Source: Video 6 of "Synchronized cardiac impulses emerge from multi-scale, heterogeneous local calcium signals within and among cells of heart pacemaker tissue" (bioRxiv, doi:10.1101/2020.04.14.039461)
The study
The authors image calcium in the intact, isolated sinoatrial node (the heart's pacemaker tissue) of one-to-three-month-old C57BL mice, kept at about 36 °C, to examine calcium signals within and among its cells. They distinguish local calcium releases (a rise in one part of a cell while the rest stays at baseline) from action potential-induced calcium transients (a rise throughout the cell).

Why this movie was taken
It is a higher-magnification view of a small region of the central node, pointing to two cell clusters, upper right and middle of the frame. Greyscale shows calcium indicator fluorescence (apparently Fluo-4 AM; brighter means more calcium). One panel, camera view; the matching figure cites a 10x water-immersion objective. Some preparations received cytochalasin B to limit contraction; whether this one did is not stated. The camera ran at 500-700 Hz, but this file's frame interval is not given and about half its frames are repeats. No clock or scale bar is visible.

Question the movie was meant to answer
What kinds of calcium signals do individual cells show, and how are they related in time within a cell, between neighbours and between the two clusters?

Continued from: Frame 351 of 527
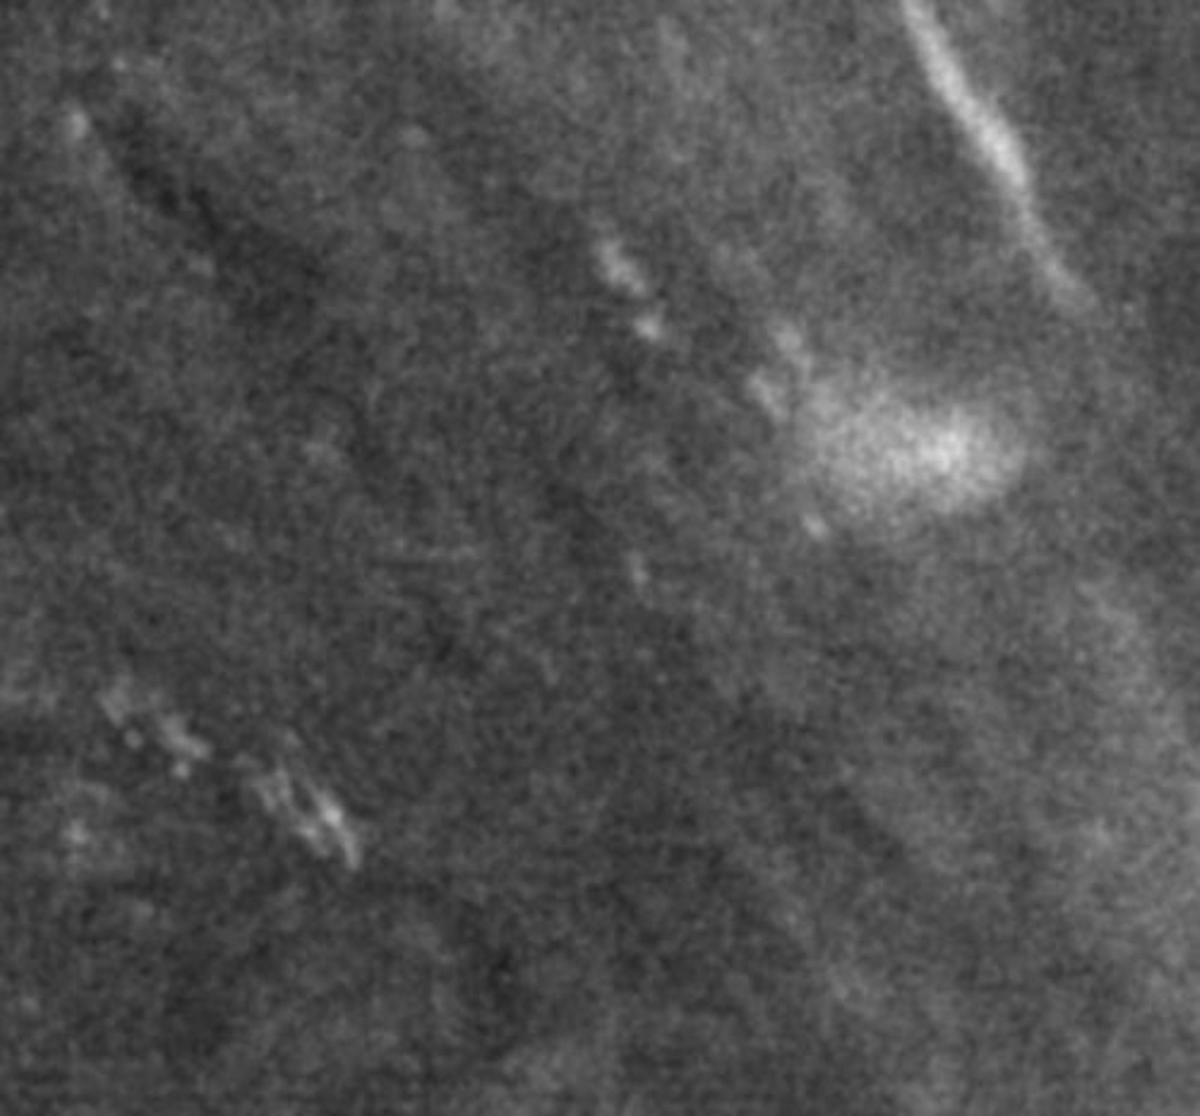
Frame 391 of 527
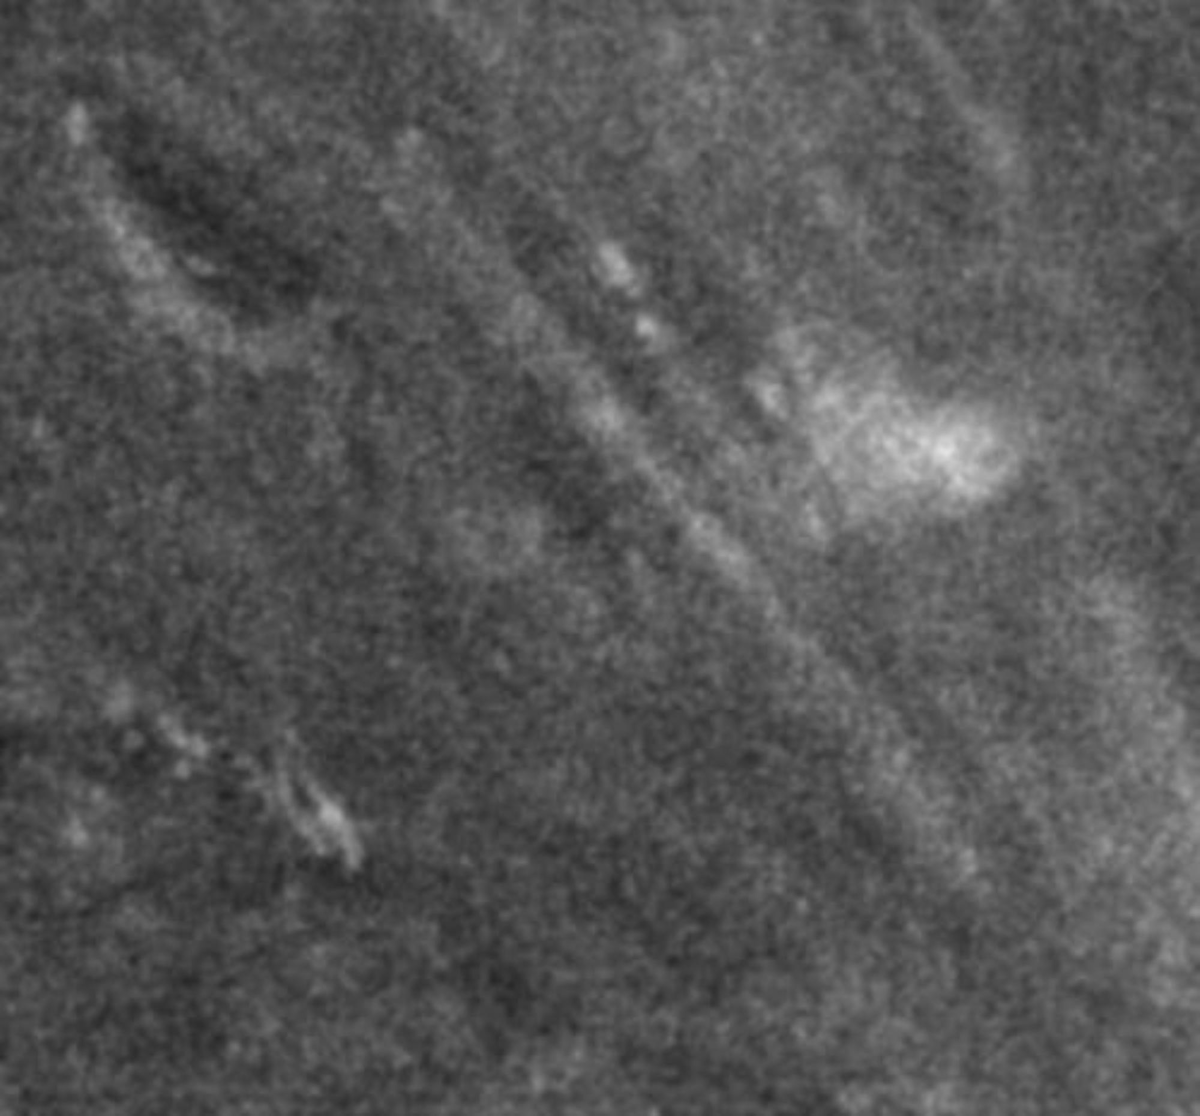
The central strand and curved cell fire together again, about 83 frames after their last firing, following another build-up of local release. From about frame 361 to 367, some 25 frames earlier, spots appear in dim cells flanking the strand and then in its middle; they multiply and spread until several foci dot the strand while the rest is still dim. These are probably diastolic local releases, and the foci still visible in the early transient are the same sites. A faint spot on the curved cell also precedes its firing. The streak below the static spots belongs to the flanking cells that release each cycle before the strand fires.

In between, the strand beyond the patch made its predicted second transient: it rested, lit abruptly along its visible length together with the far upper-edge strand, then faded slowly and is still not fully recovered. Its lead over the central firing has shrunk from about 33 to 25 frames over the cycles seen. The two rhythms therefore slip past each other, which favours weakly coupled or independent pacemakers at nearly two to one over strict locking or a fixed alternate-beat block.

The thin upper-right cell only decays, skipping the strand's second transient.

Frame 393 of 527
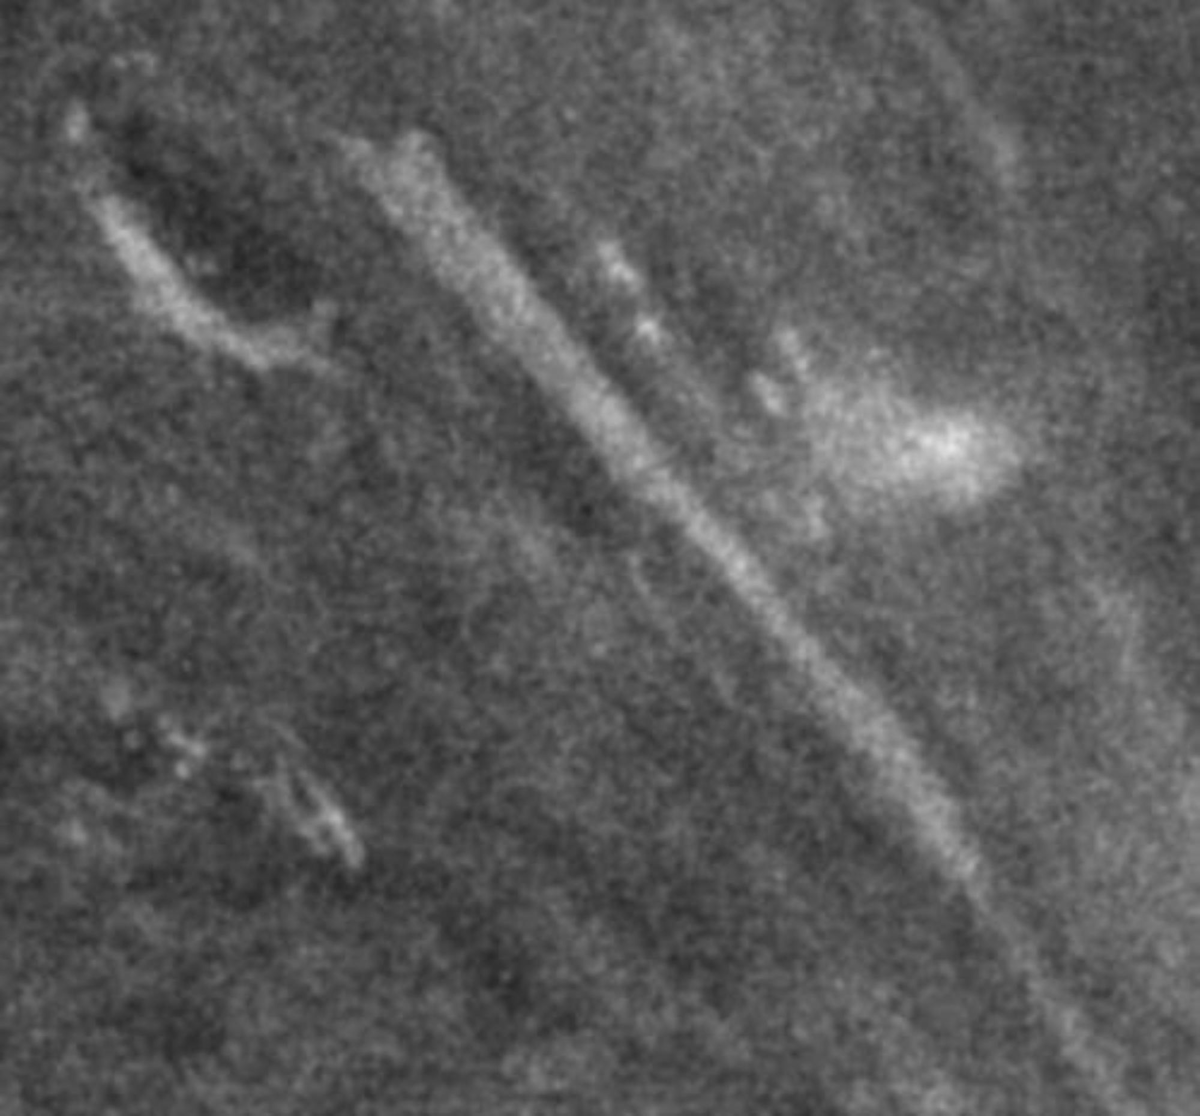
The central strand's action potential-induced transient has now filled it, and calcium evens out along its length within about two frames. The foci seen a moment ago merge into a uniform glow as the dimmer upper and lower stretches catch up. They had been growing for many frames, so they were diastolic release sites overtaken by triggered release, not merely its uneven start. The middle, where they lay, leads the ends by about a frame, which suits a transient starting near the release sites but could also reflect extra calcium already there.

The narrow lower continuation lights last, clear only after the main strand is bright, as in earlier cycles. The lag is about a frame or less, so it could be a separate, coupled cell excited slightly later or slower, weaker release. The upper end fills into two tips, so two cells may lie side by side there.

The curved cell again rises in step with the strand, its dimmer hook included, supporting coupling or a shared input. Meanwhile, the strand beyond the patch keeps recovering and the thin upper-right cell does not refire, so this excitation remains confined to the central group.

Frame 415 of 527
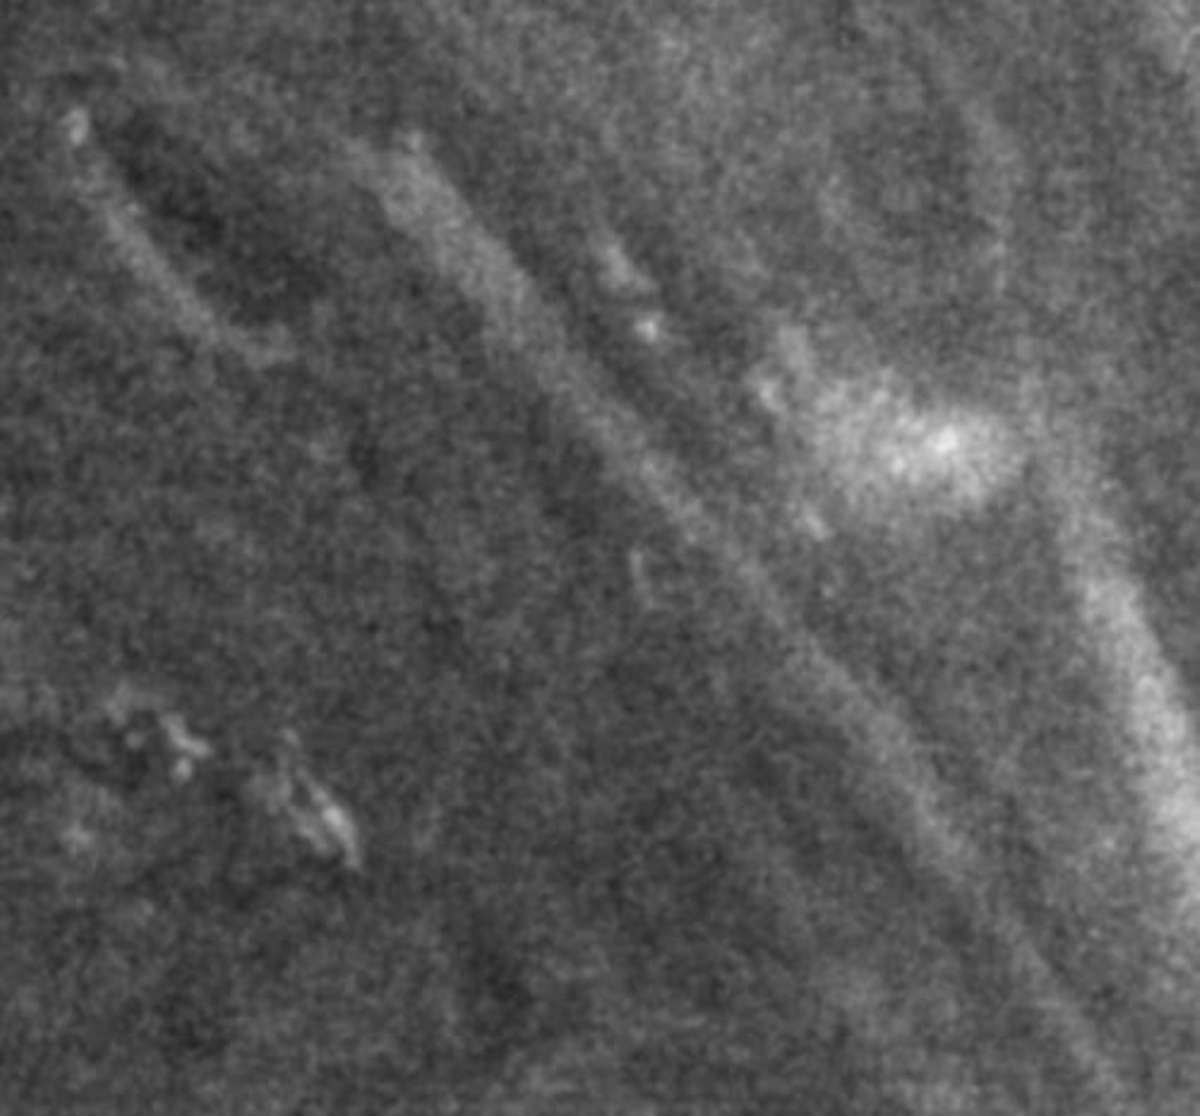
The strand beyond the patch fires its next action potential-induced transient as the central group recovers, but later in the central cycle than before, about 18 frames after the central firing against 9 at first. It first sinks close to rest while central calcium is still high, so this is a new excitation, not a prolonged one. It fills along its visible length within one or two frames; the end beside the patch is dimmer but does not lag, and the far upper-edge strand rises with it. The growing delay continues the slip between two rhythms that run close to two to one.

A small spot appears on this strand just before it fills, while the rest is still dim. This may be a diastolic local calcium release, but it is faint and does not recur before the strand's other firings, so I would not call it a trigger.

The narrow lower continuation becomes clearly bright before fading with the central strand, whose upper part again keeps calcium longest. The curved cell falls nearly to background. The thin upper-right cell is still faint, without a clear transient.

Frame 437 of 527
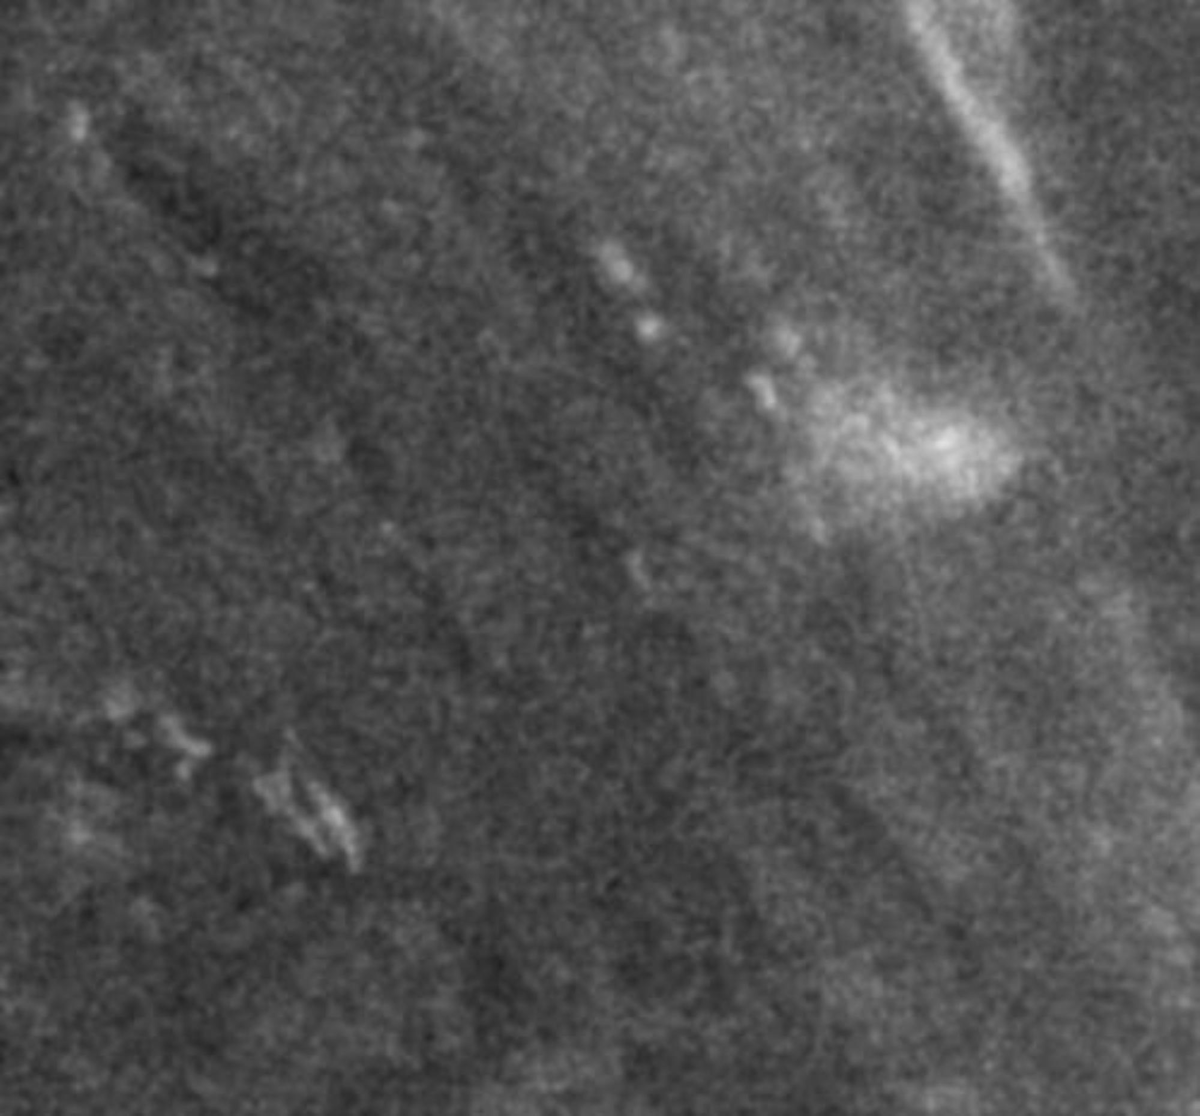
The thin upper-right cell fires an action potential-induced transient while its neighbours return to diastole, so its rhythm is again out of step with the strand beyond the patch. That strand holds its calcium briefly, then decays slowly and is nearly at rest when the thin cell lights. A broader, blurred cell beside the thin cell's top rises about 2 frames earlier, as it has before each of the thin cell's firings, so it probably passes excitation on or shares its source.

Calcium appears first in the thin cell's upper part and reaches its faint lower end within several frames. With the earlier rise beside its top, this suggests that excitation enters from above, partly outside the view, though slower release in the lower end would look similar. About 105 frames have passed since its last firing, against 67 between its small transient and that one, which favours variable conduction or loose coupling over a fixed rhythm.

The central and curved cells are silent. The recovering strand's middle again lingers with a faint focus, making the spot I noted before its last firing less convincing as a local release.

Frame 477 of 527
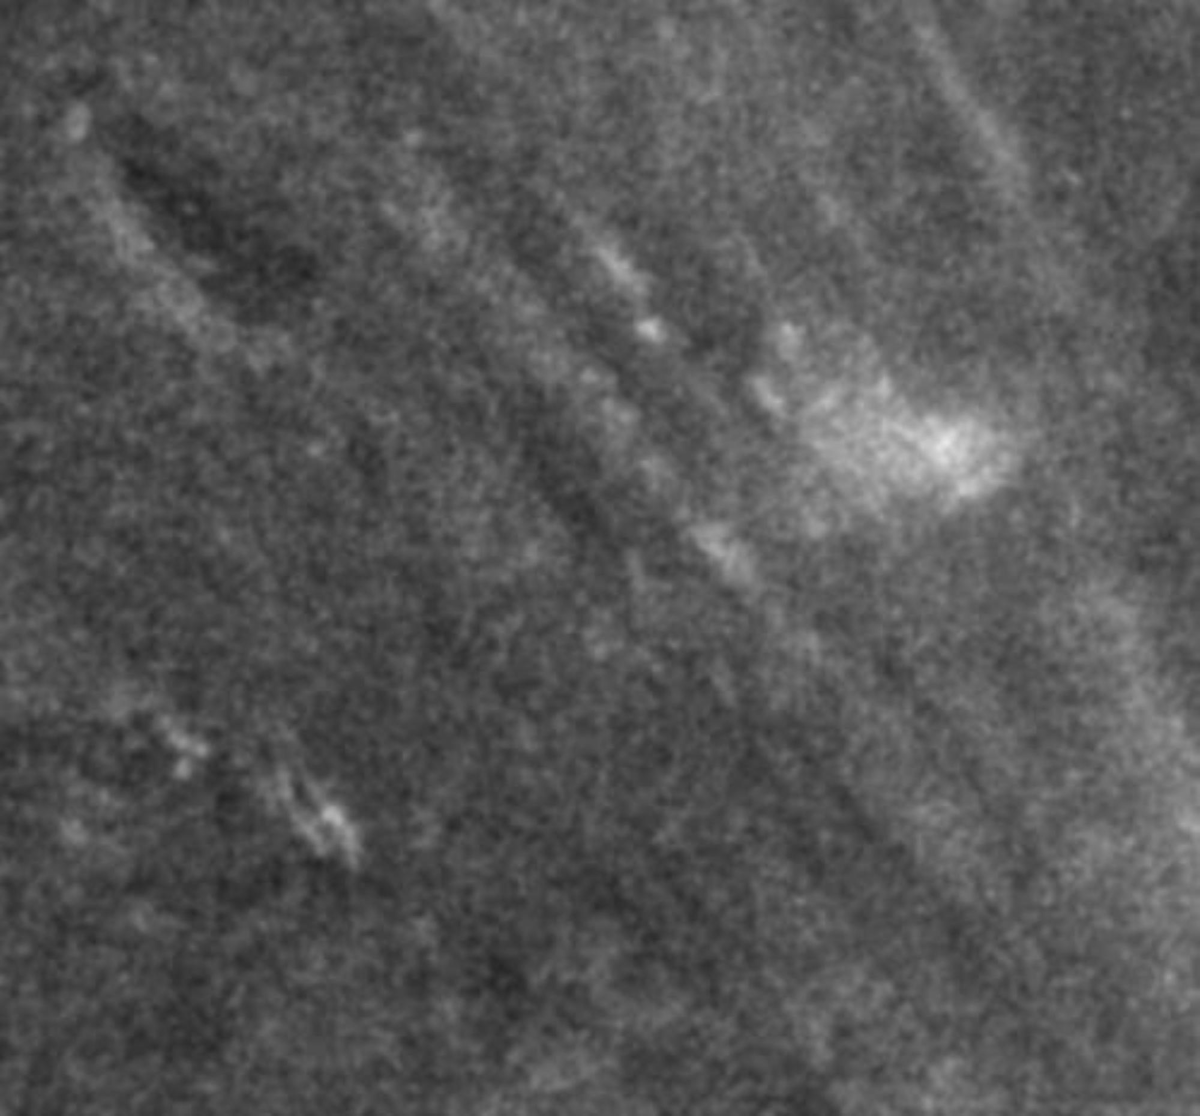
The central group is starting its next action potential-induced transient, about 86 frames after its last. The strand beyond the patch has meanwhile made its predicted second transient: it rested, lit abruptly along its length with the far upper-edge strand, then decayed almost to rest, its end beside the patch dimming first.

From about frame 449, nearly 30 frames before the central firing, local releases appear in the flanking dim cells and in the strand's middle. Patches in the flanking cells open into pairs of slow fronts, and from about 468 a site in the strand's lower middle, the same one that dominated the first three cycles, becomes the brightest. It is still the brightest focus as calcium rises along the strand and the curved cell. These are probably late-diastolic local releases, now seen before every central firing in view; causation remains unproven. The streak in line with the static spots is one of the releasing cells and brightens further when the group fires.

The thin upper-right cell fired before the strand beyond the patch this time and only faded afterward, so their order still varies.

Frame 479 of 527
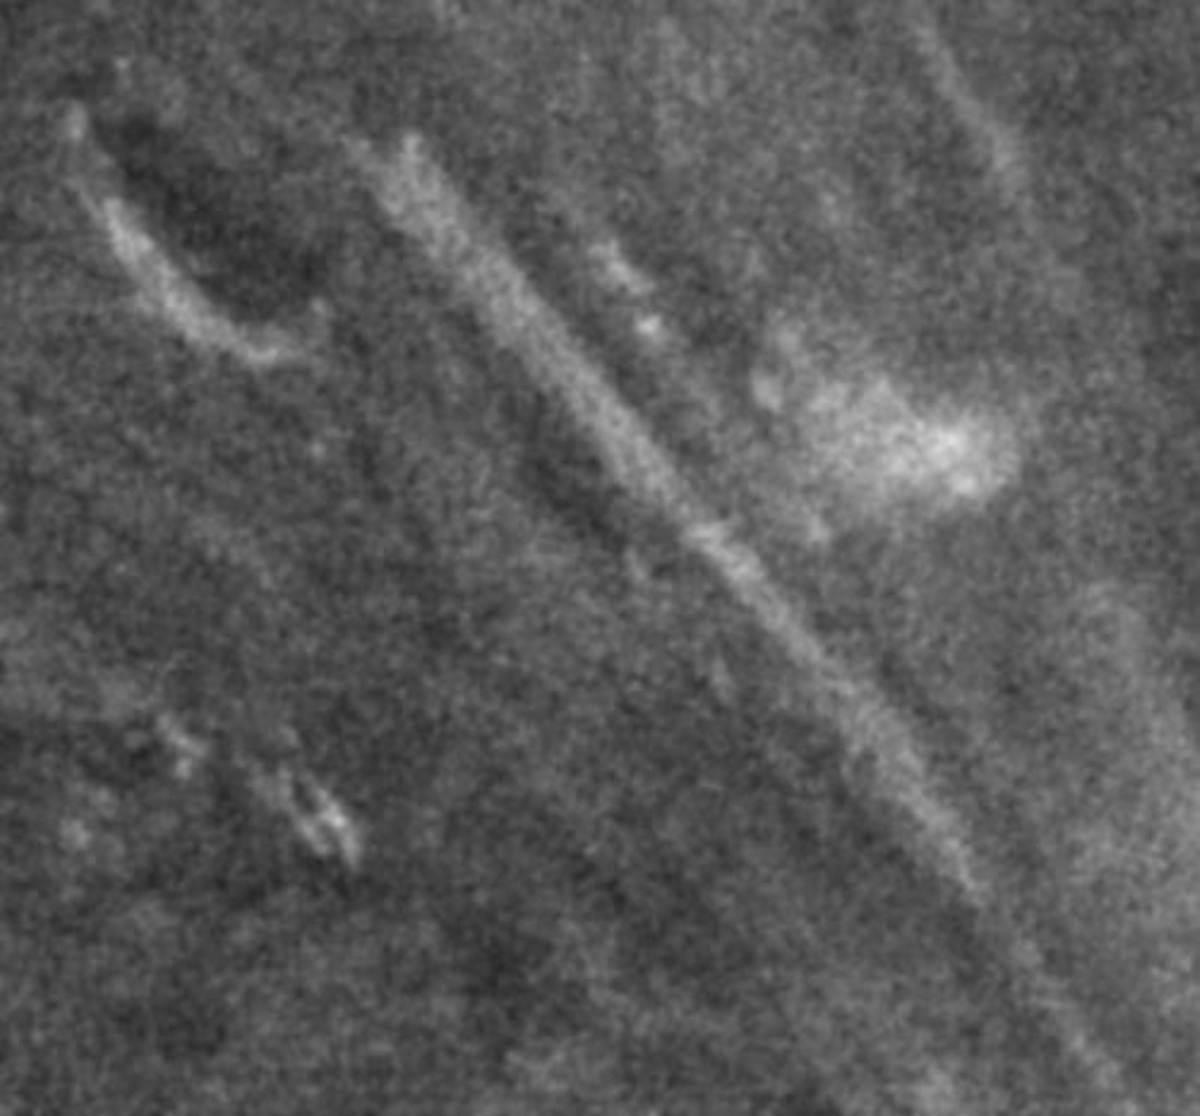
The central strand's action potential-induced transient now engulfs the earlier local release sites, and calcium becomes nearly uniform along the strand within two frames. The upper and lower stretches brighten together, about a frame after the middle, and the lower-middle focus soon barely stands out. Before firing, release fronts crept only a short way in 20 to 30 frames, so a calcium wave cannot have filled the strand; electrical excitation, with L-type entry triggering ryanodine receptors along the whole length, fits. The releases in the strand and its flanking cells could still have contributed inward exchanger current beforehand, but nothing here shows that they set the timing.

The curved cell rises in parallel along its whole length without a visible focus of its own, which fits coupling or a shared input. The narrow lower continuation is the last to light, repeating its slight lag behind the strand and supporting a separate, coupled cell. This stage recurs about 86 frames after the last one, so the slow rhythm is steady to within a few frames. The upper-right group only fades, leaving this excitation confined to the central group.

